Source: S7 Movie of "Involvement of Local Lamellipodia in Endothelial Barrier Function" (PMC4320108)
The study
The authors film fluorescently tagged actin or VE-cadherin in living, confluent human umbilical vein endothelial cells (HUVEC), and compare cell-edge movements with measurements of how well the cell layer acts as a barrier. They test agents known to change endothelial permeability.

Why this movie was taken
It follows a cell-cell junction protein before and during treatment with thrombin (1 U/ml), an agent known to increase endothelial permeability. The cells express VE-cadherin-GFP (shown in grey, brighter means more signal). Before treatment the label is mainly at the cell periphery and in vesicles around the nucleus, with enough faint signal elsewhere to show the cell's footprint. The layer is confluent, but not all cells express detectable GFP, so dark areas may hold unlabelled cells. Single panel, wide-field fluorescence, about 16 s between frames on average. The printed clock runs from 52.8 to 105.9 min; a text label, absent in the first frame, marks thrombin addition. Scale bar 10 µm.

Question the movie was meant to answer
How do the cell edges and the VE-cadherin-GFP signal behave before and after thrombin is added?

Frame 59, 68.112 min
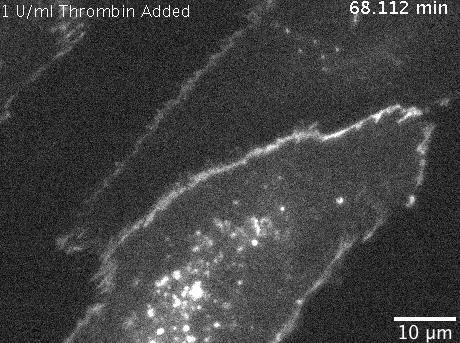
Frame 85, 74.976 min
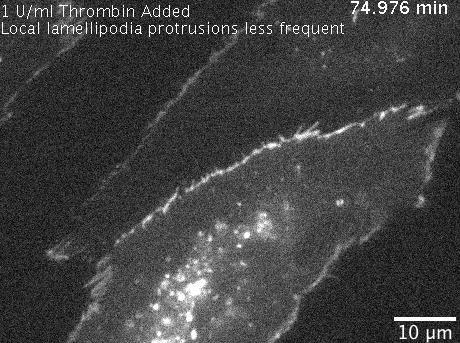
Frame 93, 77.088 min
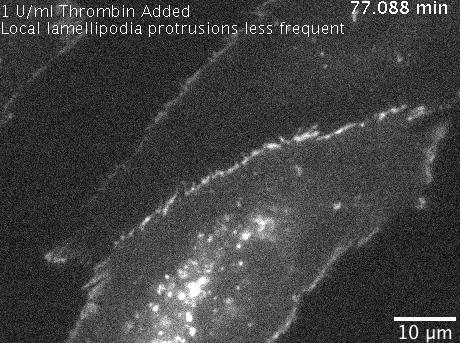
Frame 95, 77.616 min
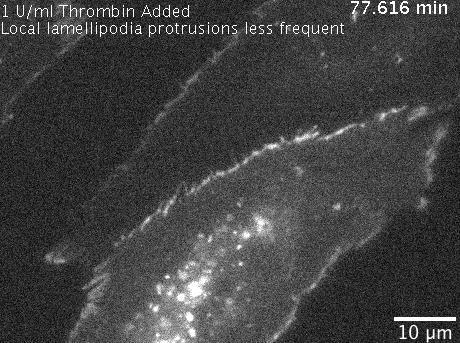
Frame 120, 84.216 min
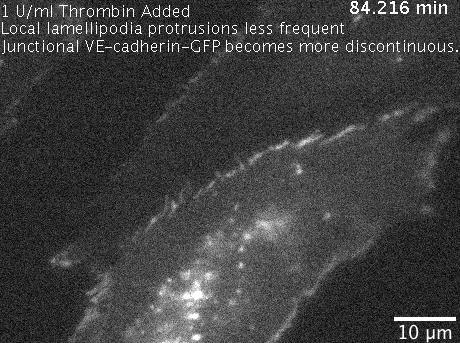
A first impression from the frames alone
Junction loss in two steps: the broad VE-cadherin band collapses within about 3 min, and the thin line left behind splits over the next 10 min or so. The frames show a broad, nearly continuous band at 70.8 min, a thin sharp chain with small breaks at 73.9 min, and slower separation into staggered strands up to about 86 min. The authors' label for fewer lamellipodia appears by 72.3 min and their label for discontinuity only by 80.0 min, which matches two phases. Inference: the broad component is VE-cadherin in overlapping membrane, held by lamellipodia. It is lost first, leaving a core line that actomyosin pull then breaks. Losing overlap could therefore be a cause of segmentation, not just a companion of it. The change itself falls across a defocused frame (72.3 min), so its exact speed is uncertain.

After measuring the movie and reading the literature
Thrombin thins and breaks one endothelial junction
In one filmed endothelial junction, the broadest of three stretches began to thin a few minutes after thrombin and before clear breaks, but the sharpest thinning is hidden by a focus change, and two already narrow stretches also became uneven, so there is no good evidence that thinning causes the breaks.

No test of cause can be run on this movie: it has no membrane, actin or depth information, and no second VE-cadherin thrombin movie exists here. The reader's idea was that thrombin first collapses a broad VE-cadherin band within three minutes, and that this loss of overlap lets the remaining line split.

What is seen: the seam becomes thin and then beaded. But the collapse falls across a loss of focus, soft from frame 70, badly defocused at 75-80, abruptly sharp at 81. A neighbouring seam sharpens across the same gap without losing signal, and matching blur reproduces about half to nearly all of the final width step. The paper notes focus re-adjustment on its Nikon system. The speed is not trustworthy.

Some thinning is real. In one of three stretches, the broad one, outer/core signal falls from 0.41 to 0.31 by frames 66-69, while the core is not reduced and breaks are absent; focus-matched frames narrow from 7.57 to 6.97 to 5.19 pixels, the first value from only two frames. Against this, unevenness also rose slightly, and flank values as low as 0.285 occurred before thrombin. Total signal shows no step; it declines smoothly from about 70 min, eight minutes after thrombin.

The largest thinning and the first breaks share one blind interval. At frames 81-84, 13% of positions are weak in the broad stretch, none in the middle and 6% in the upper; blur does not remove those in the broad stretch. That ranking favours the reader. Other results do not: middle and upper flanks were unchanged at 66-69, yet both stretches became uneven across the gap, and the upper one slightly before it. Across 20 blocks, early flank loss did not predict core loss (rho 0.13 and 0.00). Only at 86 min did originally broader blocks retain less signal (rho -0.51, non-independent blocks). Narrow flanks before thrombin were not accompanied by notable breaks.

Parallel effects of one thrombin response remain the simpler account, at about 60%. Contractile pull is inferred: the paper's Fig 6 shows phospho-myosin raised by 5 min, and others link tension to discontinuous junctions.

The same cells untreated show no segmentation in 52 min. The paper already states fewer lamellipodia, then breaks, and Fig 4B shows this seam at 70.8 and 75.0 min. What is left is one focus-limited width measurement in one stretch, worth a z-stack at most.

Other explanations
1. Two causal steps, overlap loss permitting splitting. For: early flank loss in the broad stretch, most breaks there; protrusion frequency is lowest 5-10 min after thrombin (Fig 3B), so it drops before or with the thinning. Against: flank loss does not predict local core loss; narrow stretches also become uneven; the paper says most lamellipodia carry little VE-cadherin. No overlap was measured. About 15%.
2. Width change only focus or spontaneous variation. For: blur match; 66-69 values within the pre-thrombin range. Against: 81-91 FWHM 5.19 and outer/core 0.21 are below that range (5.43, 0.285), and focus-matched frames narrow; breaks survive blurring. About 15%.
3. Sloping overlap tilting so its projection narrows. For: wide-field image. Against: total signal also falls. Needs z-stacks. About 10%.
Bleaching is an unlikely main cause up to 77 min: neighbouring seam 225 (frame 58) and 244 (91) while low total fell 797 to 514. After that the neighbour falls too (143 by 90 min), so a contribution later is not excluded.

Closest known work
PMC4320108 (opened; source, nearest): same seam, same order, lamellipodia down then breaks. Left as new: only a width measurement in one stretch, within focus limits.
PMC4947187 (opened passages): thrombin-induced focal adherens junctions filmed in HUVEC; same stimulus and end state; no width-first analysis seen.
PMC2845098 (opened passages): discontinuous HUVEC junctions depend on stress-fibre tension, reduced by ROCK inhibition; TNF-alpha context.
PMC7815704 (opened passages; review): intermittent lamellipodia make VE-cadherin plaques in overlaps; supports the overlap idea in general.
PMC13137838 (opened passages): transient VE-cadherin linearization under shear stress, with lower tension; different stimulus.
PMC12454053 (abstract opening only): TNF-alpha linearization intermediate before gap/JAIL cycling.

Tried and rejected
Global sharpness as focus test: frames 69 and 81 score alike but the neighbouring seam differs. Vesicle size: did not track seam focus (area 42 vs 43). Bottom-right seam: remodels, poor control. Absolute break threshold: confounded by dimming, replaced by CV and a median-relative measure. Timing inside frames 70-80: blur lowers CV, so unresolved. S6 as test of 'narrow yet continuous': never as narrow as 5.2 px, early display clipped. A check stopped on an indexing error after the low stretch; rerun in a check. My first draft said narrow stretches break on the same schedule and that CV was unchanged before the gap; a check and the mid break fraction of 0 at 81-84 did not support that wording, so both were withdrawn.

